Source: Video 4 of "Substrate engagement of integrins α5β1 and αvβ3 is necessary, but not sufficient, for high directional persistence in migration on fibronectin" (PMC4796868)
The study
The authors plate fibroblasts on surfaces coated with one of two matrix proteins, fibronectin (FN) or vitronectin (VN), and compare adhesion and migration, asking what the integrins α5β1 and αvβ3 do in each.

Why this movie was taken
It is part of the description of focal adhesion behaviour on the two coatings. The cells are rat embryonic fibroblasts (REF52) stably expressing paxillin fused to yellow fluorescent protein, which marks adhesions to the substrate. They are on coated glass, filmed live by TIRF microscopy, which shows only the part of the cell close to the glass. Contrast is inverted: dark means more paxillin signal. Left panel: FN. Right panel: VN, with two fixed regions circled in yellow and enlarged in the boxed insets. Filming began about 6 h after seeding; the printed clock runs from 0 to 240 min over 33 frames (about 7.5 min apart if evenly spaced). Scale bars 10 µm.

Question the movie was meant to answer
How do individual adhesions change over time as the cell moves, where in the cell and on the substrate does this happen, and does it differ between the two coatings?

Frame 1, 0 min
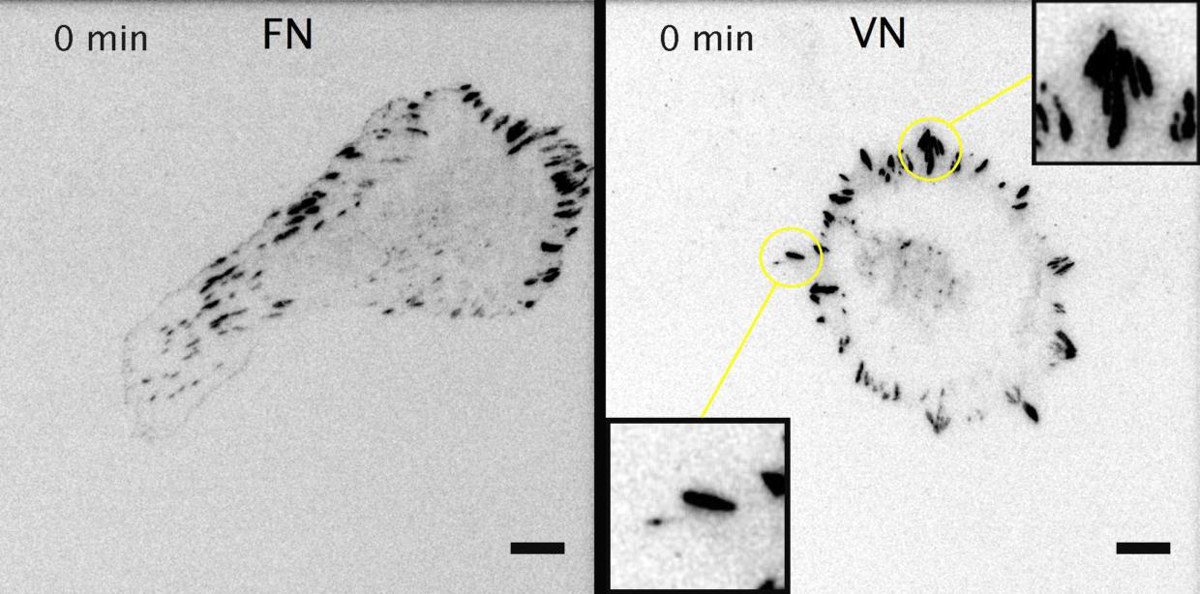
These fibroblasts grip the coated glass through focal adhesions, where clustered integrins bind the matrix outside and connect, through paxillin, talin, vinculin and other proteins, to contractile actin bundles inside. In general, small contacts form under a protruding edge, enlarge under actomyosin tension, and either disassemble or slide as the cell moves past. The coating biases which integrins engage: α5β1 binds fibronectin but not vitronectin, while αvβ3 can bind both. The movie asks whether that choice changes where adhesions form, how long they last and whether they stay put; paxillin-YFP reports the adhesions, not which integrin is in them.

About 6 h after seeding, the cell on fibronectin is already elongated and polarised. It carries large adhesions along the broad end and one flank, finer ones in the narrow end, and small contacts beneath the body. One frame cannot tell which end leads. The cell on vitronectin is spread but nearly round, its adhesions forming a ring of thick, mostly radial plaques, which suggests tension directed inward all around. Its interior holds only faint puncta, so the cell is anchored almost entirely at its rim. In the circled regions, one cluster has merged into an arrowhead-like group, and a single plaque sits outside the ring, probably at the tip of a protrusion or left by a retracting edge.

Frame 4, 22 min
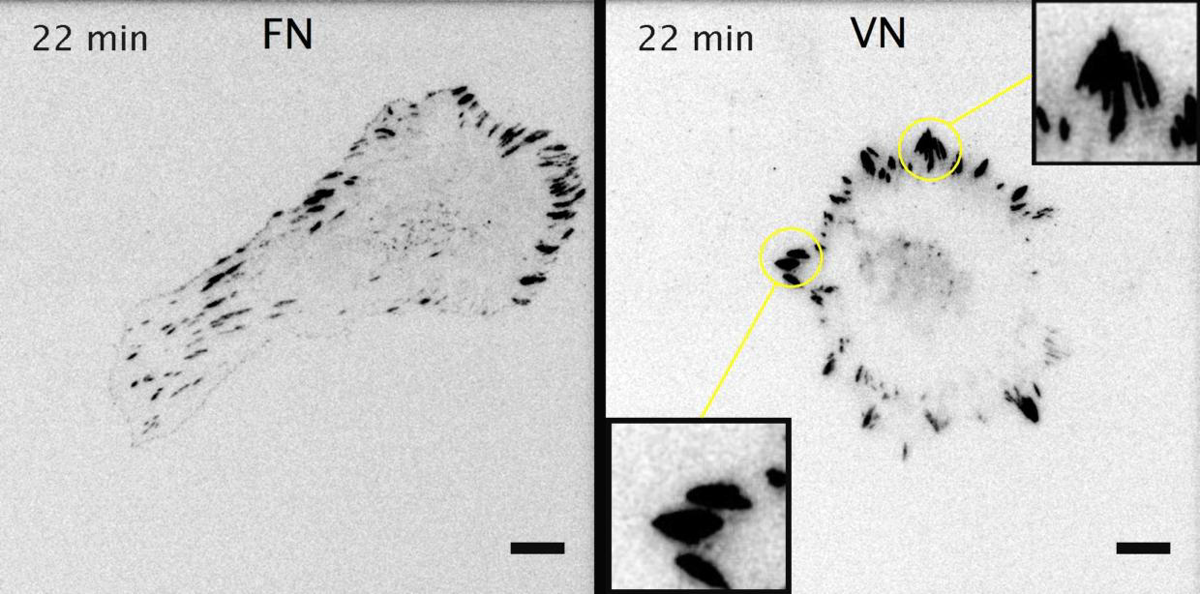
On vitronectin, the cell is building new anchorage at a local outgrowth beyond its adhesion ring. The faint punctum outside the circled lone plaque became a full plaque within about 7 min, a third appeared beside them, and all thickened while staying nearly in place. This favours an advancing protrusion over the retraction remnant I suggested earlier: new contacts probably recruit paxillin quickly as actomyosin pulls on them. New plaques also form outside the lower rim. On the opposite side from the outgrowth, plaques thin into fine streaks and largely vanish, so the ring is being remodelled unevenly, perhaps an early break in symmetry. The arrowhead cluster keeps its position, broadening at its outer end as its inner tail shortens.

On fibronectin, adhesions in the narrow end become more prominent and its margin creeps outward, while the broad end's outer adhesions shift slightly inward. The narrow end may therefore be leading, but the displacement is still small.

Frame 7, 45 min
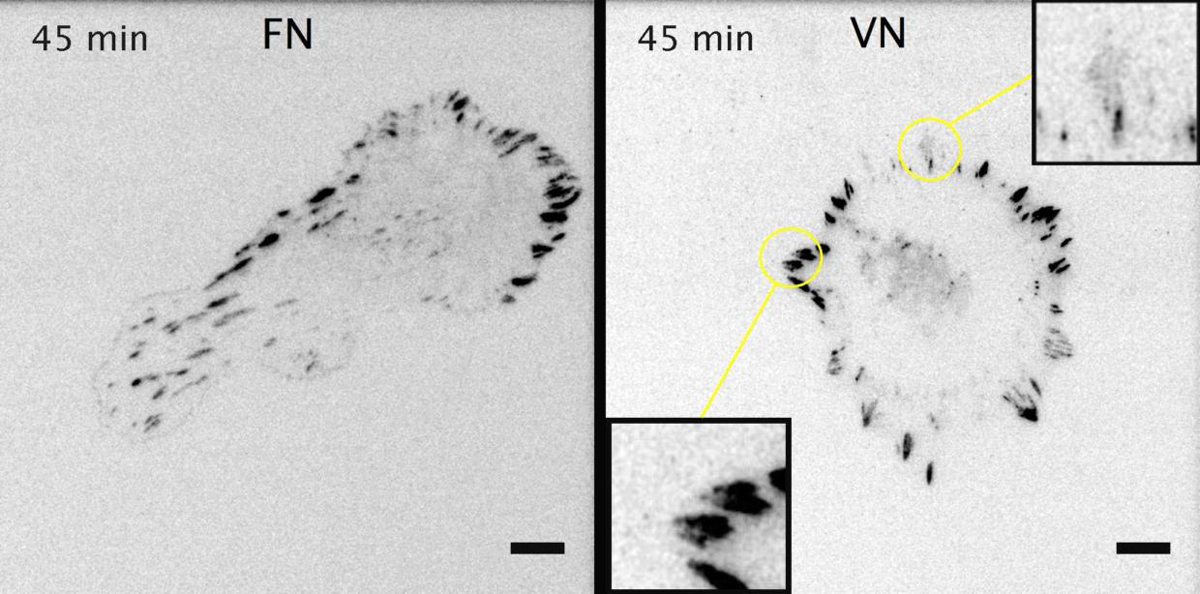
The cell on vitronectin abruptly gives up a whole sector of its rim. The circled arrowhead cluster stays dense and in place through 37 min, then by 45 min leaves only a pale footprint and a small inner remnant, and the plaques on one side of it vanish too. Nearby plaques remain sharp, so focus loss is unlikely. The cluster did not slide inward first, which suggests rapid paxillin release or local detachment under tension; the footprint could be residual paxillin or membrane left behind. At the outgrowth, the plaques are now fraying at their outer ends, so its advance has probably stalled. The opposite side, which I read as an early break in symmetry, has instead refilled with new plaques, while the lower rim adds anchors farther out.

On fibronectin, the narrow end pushes its margin outward and extends a new rounded side lobe with small, faint adhesions, strengthening the case that it leads. The broad end remains firmly anchored.

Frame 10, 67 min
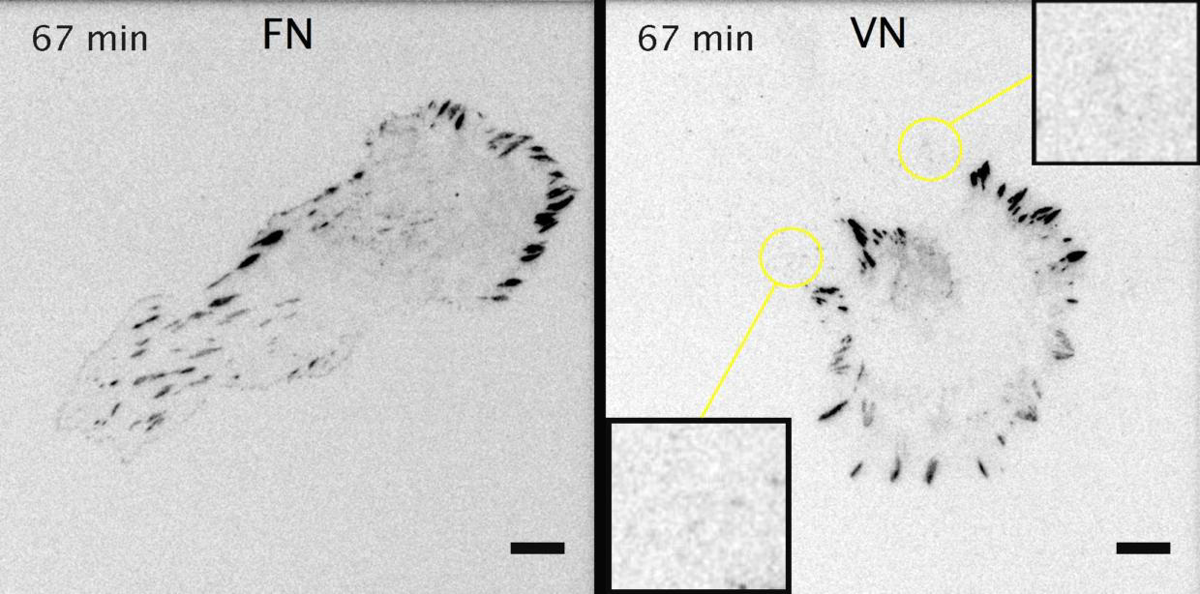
On vitronectin, the cell completes the rim collapse and begins to look polarised, with a probable rear where both circled groups stood. The left-hand group, dense at 45 min, is nearly gone by 52, along with the plaques between the two circles. The edge there recoils roughly 10–17 µm, to the border of the diffuse central signal. Sudden detachment under tension probably drives this, so the fraying I read as stalled advance may have been early failure. Both vacated footprints keep a very faint paxillin residue at 67 min, so release there is nearly but not fully complete. Fine puncta form at the recoiled edge and thicken into plaques by 60–67; starting small and far inside the old sites, they look newly assembled rather than slid inward. Next to the left circle, plaques that survived to 52 vanish by 60, and new ones stand on or just inside their sites by 67. Fresh plaques also appear along the lower margin between 60 and 67 while inner ones fade.

On fibronectin, the narrow end advances roughly 8 µm and its side lobe widens, with slender adhesions forming behind the margin. This supports it as the front. Flank adhesions thin, but the broad end keeps its large plaques, shifting only slightly inward: gradual remodelling rather than wholesale release.

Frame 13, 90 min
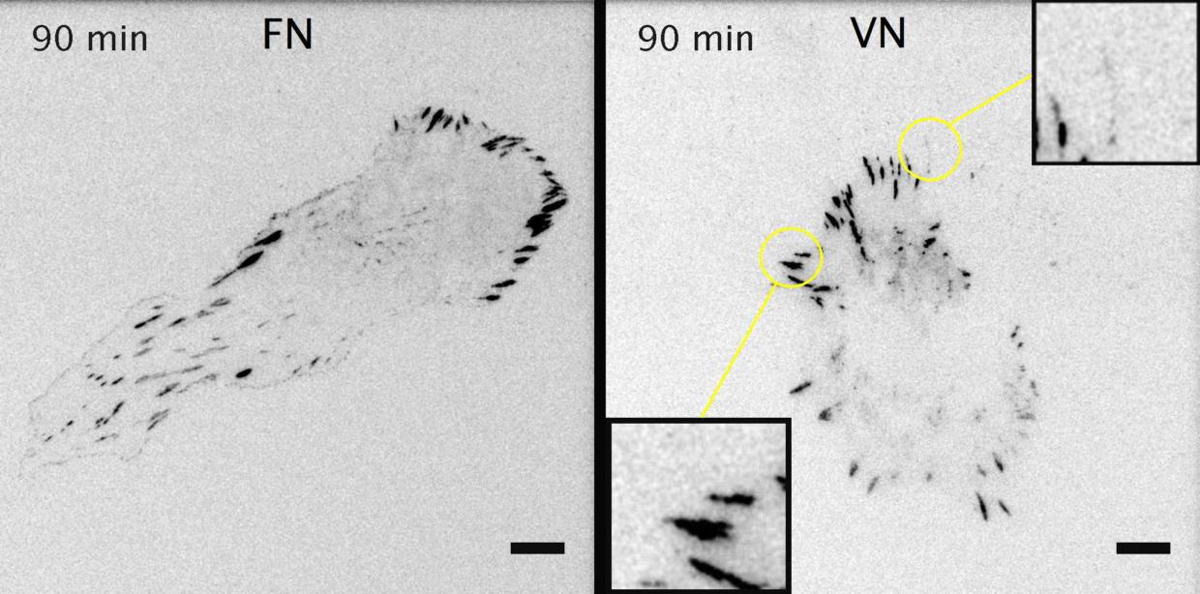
On vitronectin, the cell loses a second sector of its rim while rebuilding the first on its old sites. The thick plaques on the upper flank opposite the left-hand circle almost all vanish between 67 and 75 min, the rest of that flank fades by 82, and small plaques assemble well inside the old edge. Such rapid loss again suggests tension-driven release rather than gradual turnover.

Meanwhile, a thin contact reaches the left-hand circle at 75 min, and by 82–90 three plaques thicken there in the arrangement that stood at 45, about four-fifths of their area inside the old footprint. A row of radial plaques between the circles, built by 90, also lies largely along the rim lost earlier. Calling this side the probable rear was therefore wrong; the edge is probably protruding again, and the vacated vitronectin sites are probably still permissive or even favoured, although a similar cell outline could also guide new contacts there. Lower plaques fade where they stand as new ones form farther out.

On fibronectin, the narrow end advances roughly 7 µm and a dense new plaque forms on the lower flank, while the broad end's plaques persist and shift 1–2 µm inward, consistent with a slowly sliding rear.

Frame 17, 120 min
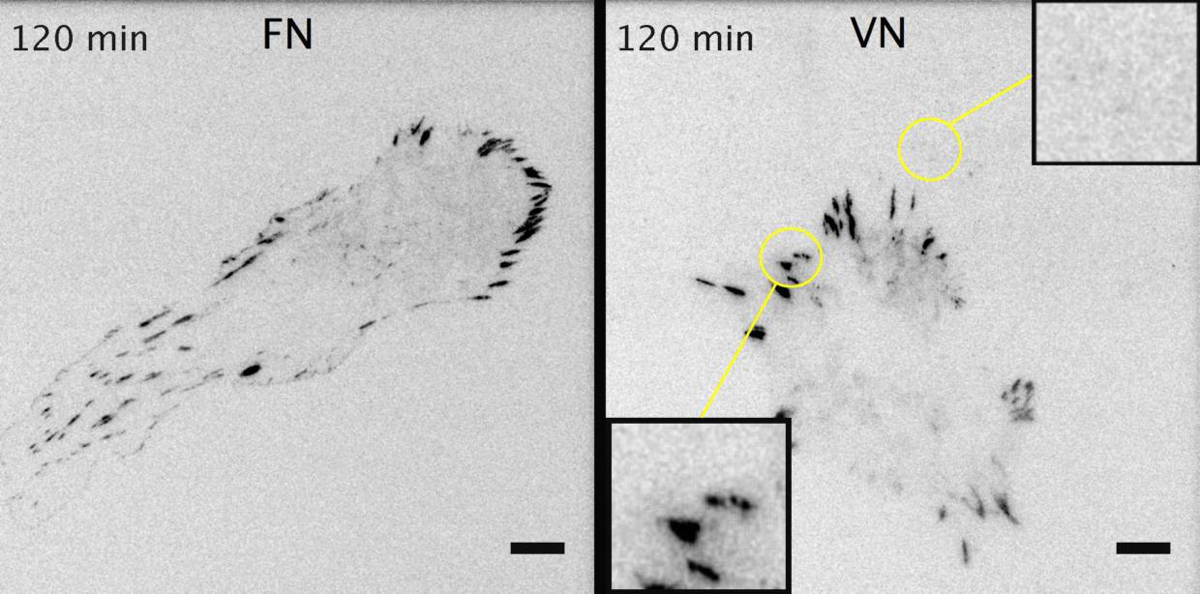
On vitronectin, the cell shifts its anchorage to new sites while old ones fail. At the left-hand circle, the plaques shrink but stay in place, as a dense plaque builds just outside by 97 min, another appears farther along by 112, and two elongated plaques lie roughly 5–13 µm beyond the circle by 120. This supports a protrusion there, fast enough that contacts matured within one frame interval. The row beside the upper circle fares worse: its outer plaques thin from 105 min, a few lengthen inward by about 2 µm, and most of that half of the row fades by 120, leaving the upper circle empty, although the plaques nearer the left circle stay dense. Renewed protrusion therefore continues only on the left-hand side. On the opposite side, plaques vanish by 105 and a fresh cluster assembles by 112–120, so competing outgrowths probably still prevent a stable front.

On fibronectin, the narrow end advances at least 5 µm, reaching the edge of view. The broad end's plaques move inward by 2–3 µm, still as a continuous band, reinforcing the sliding-rear reading, while the large flank plaques break down into thin streaks.

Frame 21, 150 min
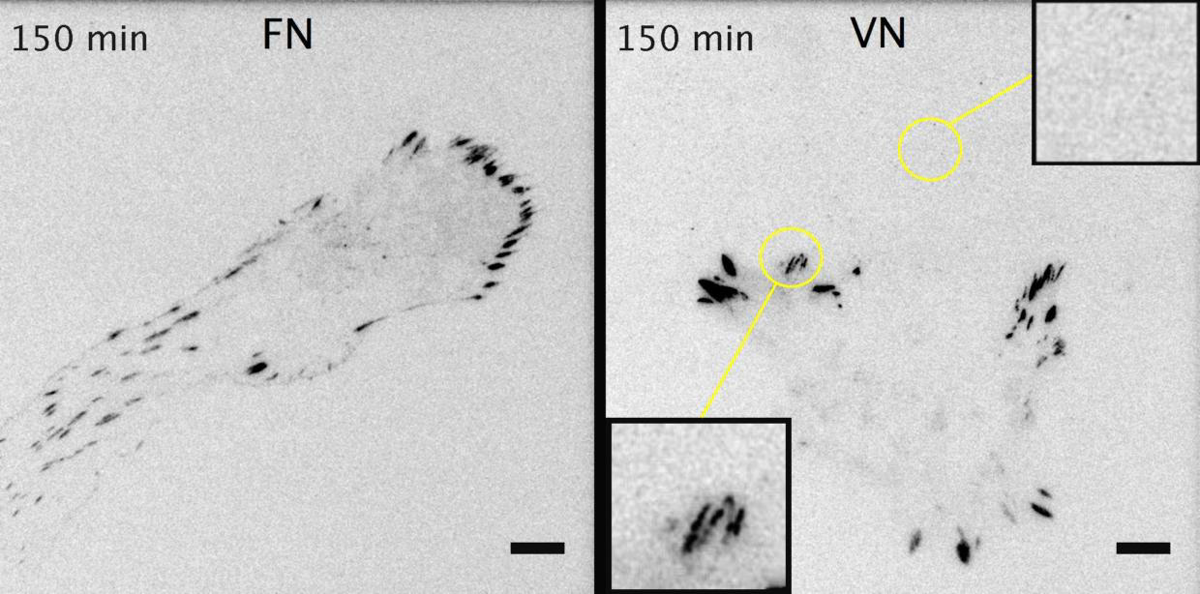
On vitronectin, the cell loses another whole sector and becomes anchored mainly at three corners. The dense plaques along the upper margin are gone from their sites by 127 min; a transient fan of streaks lies roughly 10 µm farther in, and it vanishes by 135. The fan could be dragged remnants or brief new contacts that failed during recoil. Load has probably shifted to the remaining anchors: the two outer plaques of the left-hand protrusion give way to one massive plaque by 127, which frays by 150 as a neighbour thickens, while a new cluster assembles on the opposite flank. Inside the left-hand circle, old plaques are replaced by thin parallel ones at a different angle, suggesting redirected traction rather than persistence of the same adhesions. New contacts near that circle appear from 142 min.

On fibronectin, the broad end's plaques move about 4 µm inward as a coherent band while most narrow-end adhesions stay nearly in place, further supporting a sliding rear.

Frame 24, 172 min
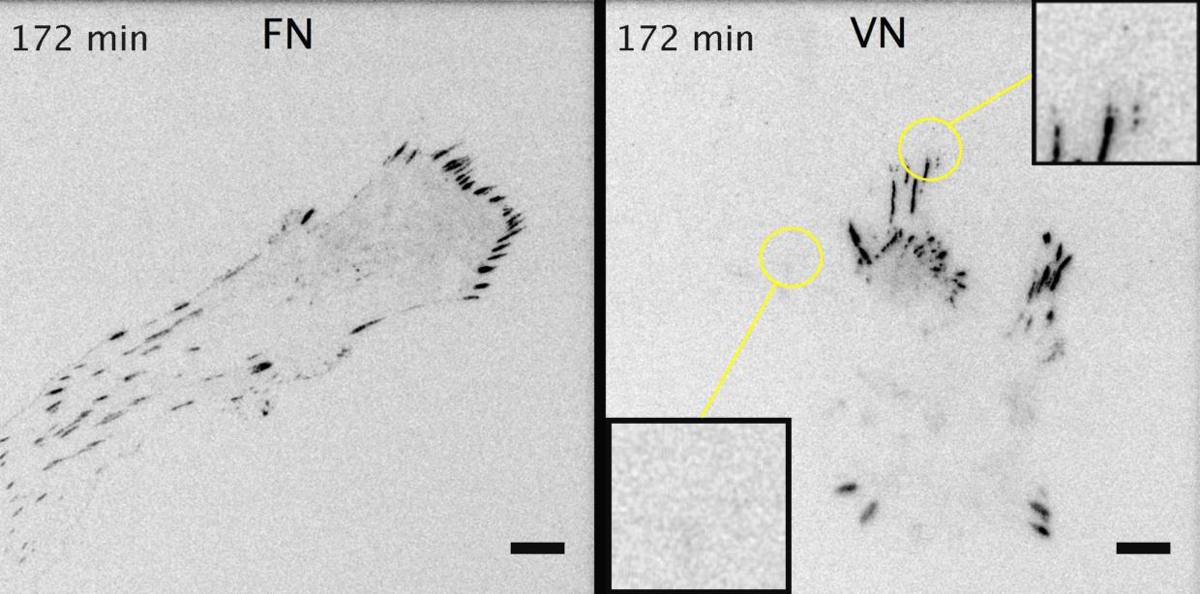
On vitronectin, the cell shifts its main outgrowth from the left-hand site back to the collapsed upper margin, where its adhesions return to earlier sites. A few small contacts between the circles at 157 min expand into a radial arc by 165, suggesting a spreading lamella; one streak in it lies along the brief fan of 127. By 172, slender plaques 7–8 µm long stand as much as 14 µm beyond the arc and enter the upper circle, so the edge probably surged within one frame interval. Most of their area falls exactly where the radial row stood at 112, although that ground had held no detectable paxillin from 127 to 165. Something other than lingering paxillin, such as retained integrin, membrane or remodelled matrix, could mark the place; chance alignment looks unlikely for these plaques.

The old protrusion is lost as this one builds. The left circle's plaques fade by 157, scattered contacts briefly return by 165, and that site and the massive anchor outside it are empty by 172; the last anchor lies about 2 µm farther inward before vanishing. Competition for tension or protrusive machinery may link the two events. A new lower-left anchor also replaces the bottom plaque, while the opposite flank holds.

On fibronectin, the broad end slides about 3 µm inward as a continuous band, while small contacts mark minor lobes on both flanks.

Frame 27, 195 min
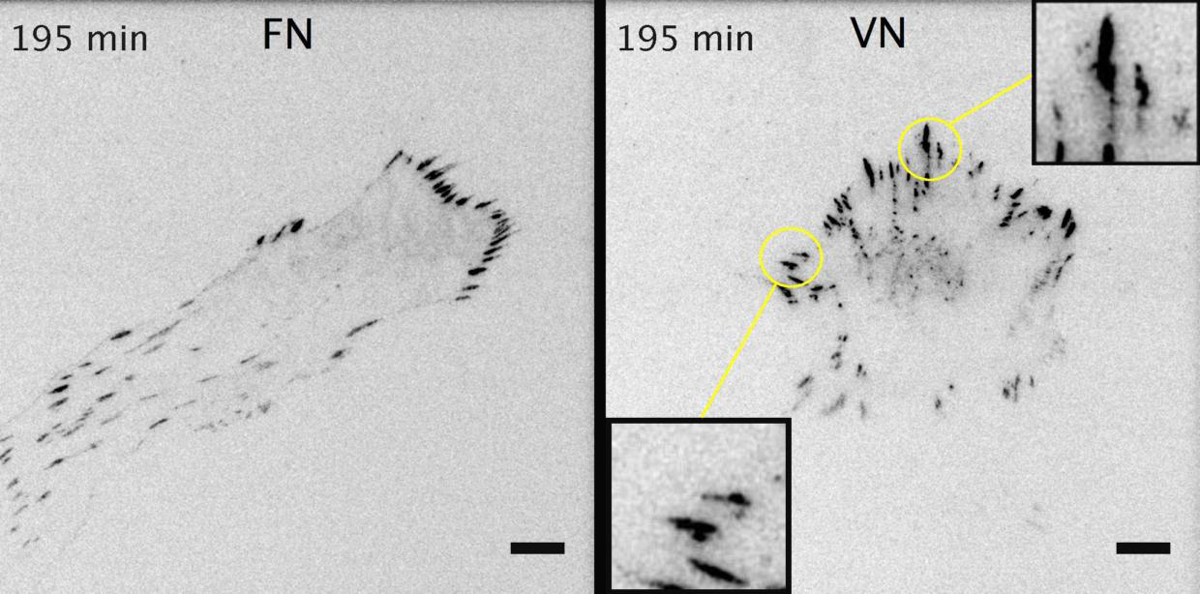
On vitronectin, the cell throws out a broad front and then releases its opposite end, its most coherent polarity so far. By 180 min the surge seen at 172 has widened into a rim of plaques across the whole upper margin. The two bottom anchors hold until 180 and are lost by 187, leaving faint residue, while small contacts assemble roughly 15–20 µm farther in; the rear probably snapped free under tension.

Within the upper circle, two plaques form over the ground of the lost arrowhead; the larger extends outward and thickens by 187 as its inner stalk breaks into puncta, so it probably follows the advancing edge by adding outside and disassembling inside. The inner arc likewise fragments largely in place. The left circle, with no measurable paxillin residue at 187, holds three plaques by 195 in nearly the positions and angles they had at 90–105. This second return to the same places strengthens the idea of a lasting mark on the substrate. It happens while the upper front persists, weakening my competition idea.

On fibronectin, the broad end slides another 2–3 µm inward as a continuous band; one flank lobe gains a row of plaques while the other loses its dense one.

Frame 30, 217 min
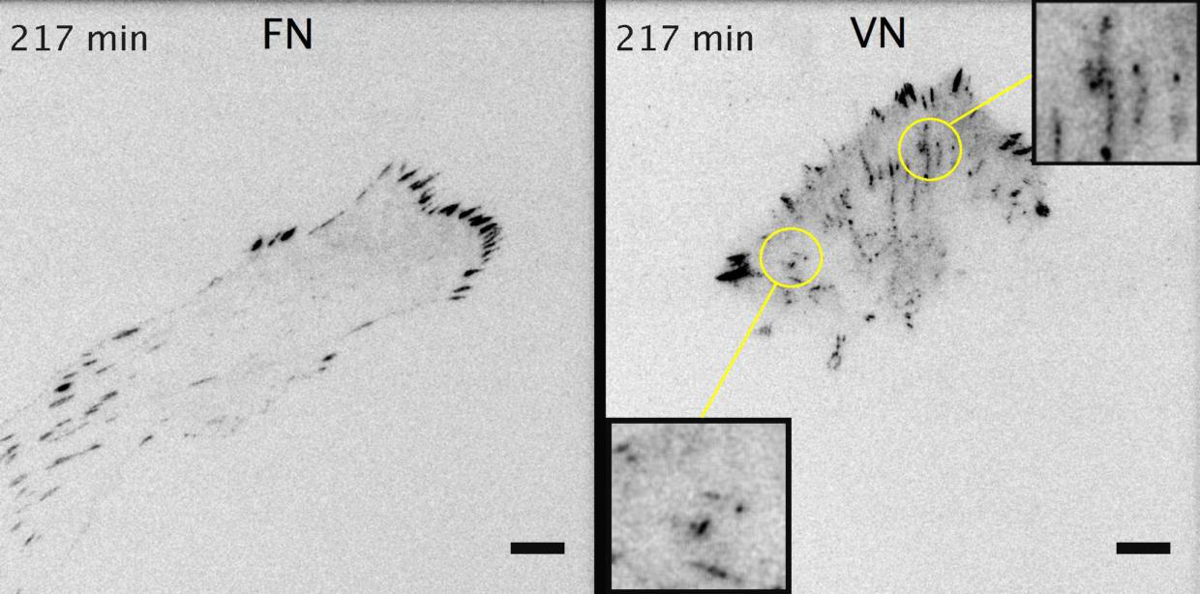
On vitronectin, the cell now moves as a unit, broadening its front while giving up its rear. The small rear contacts, assembled after the last release, fade by 202 min, so that new anchorage was short-lived; the opposite flank's outermost plaque is also gone by then, and its remaining streaks vanish by 217. Between 202 and 210 the front surges: dense plaques appear about 6–7 µm beyond the upper circled plaque, and a massive cluster forms about 10 µm beyond the left circled plaques, over the site of the anchor abandoned after 165. Anchorage is therefore reused outside the circles too. Diffuse paxillin signal between old and new rows probably marks lamella lying close to the glass. Both sites advance together, further weakening my competition idea.

As the edge passes, the circled adhesions disassemble where they stand, thinning by 210 and breaking into puncta by 217. Relief of tension as load shifts outward could drive this. Small contacts, one looped, mark the retracted rear at 217.

On fibronectin, the broad end's intact band slides another 2 µm inward, and the upper flank plaques slide a similar distance toward the narrow end.

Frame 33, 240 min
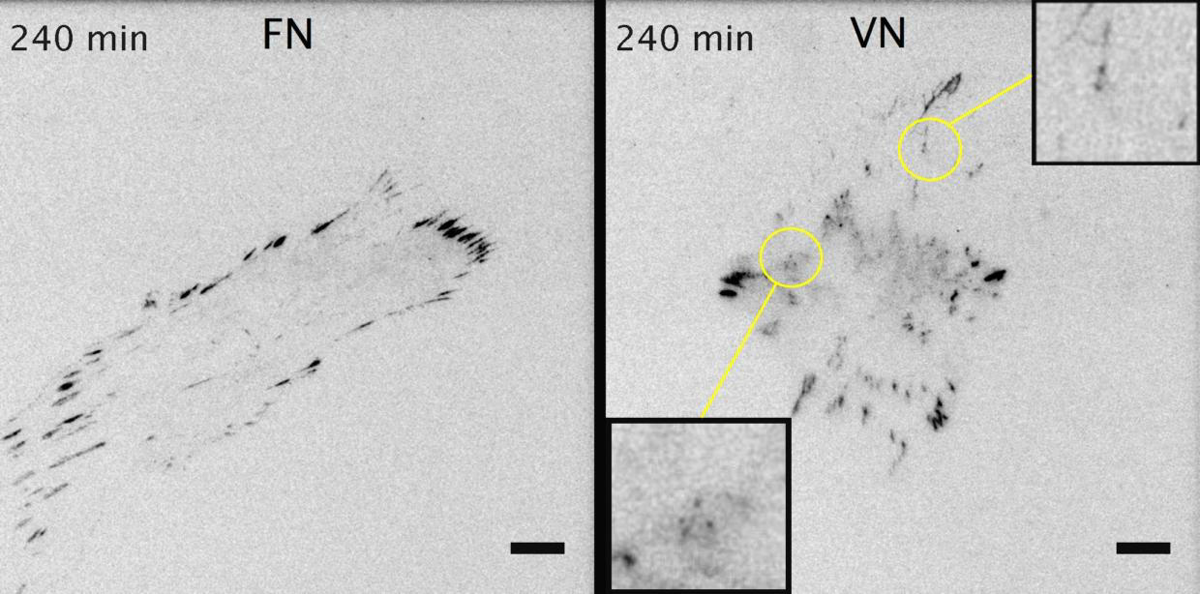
On vitronectin, the cell abandons the front it had just built and re-anchors on the side it had recently released. One flank of the front is lost by 225 min, while a new cluster assembles at its recoiled edge and small contacts appear at the former rear. By 232 these rear contacts form a row extending more than 10 µm beyond the old edge. The upper circle's puncta have meanwhile dissolved into diffuse signal, leaving the front held mainly by its outermost plaques, one of them enlarged. By 240 nearly all of that front is gone, leaving thin streaks that are probably retraction fibres; overloaded outer anchors may have failed together. The left anchor shrinks but holds, and a large plaque forms opposite. The unit-like movement I described was therefore transient.

On fibronectin, the broad end slides about 3–4 µm farther inward, faster than in the first hour, but its upper corner thins into streaks, so the band is no longer intact. Flank plaques shift toward the narrow end as others form, preserving the cell's axis.

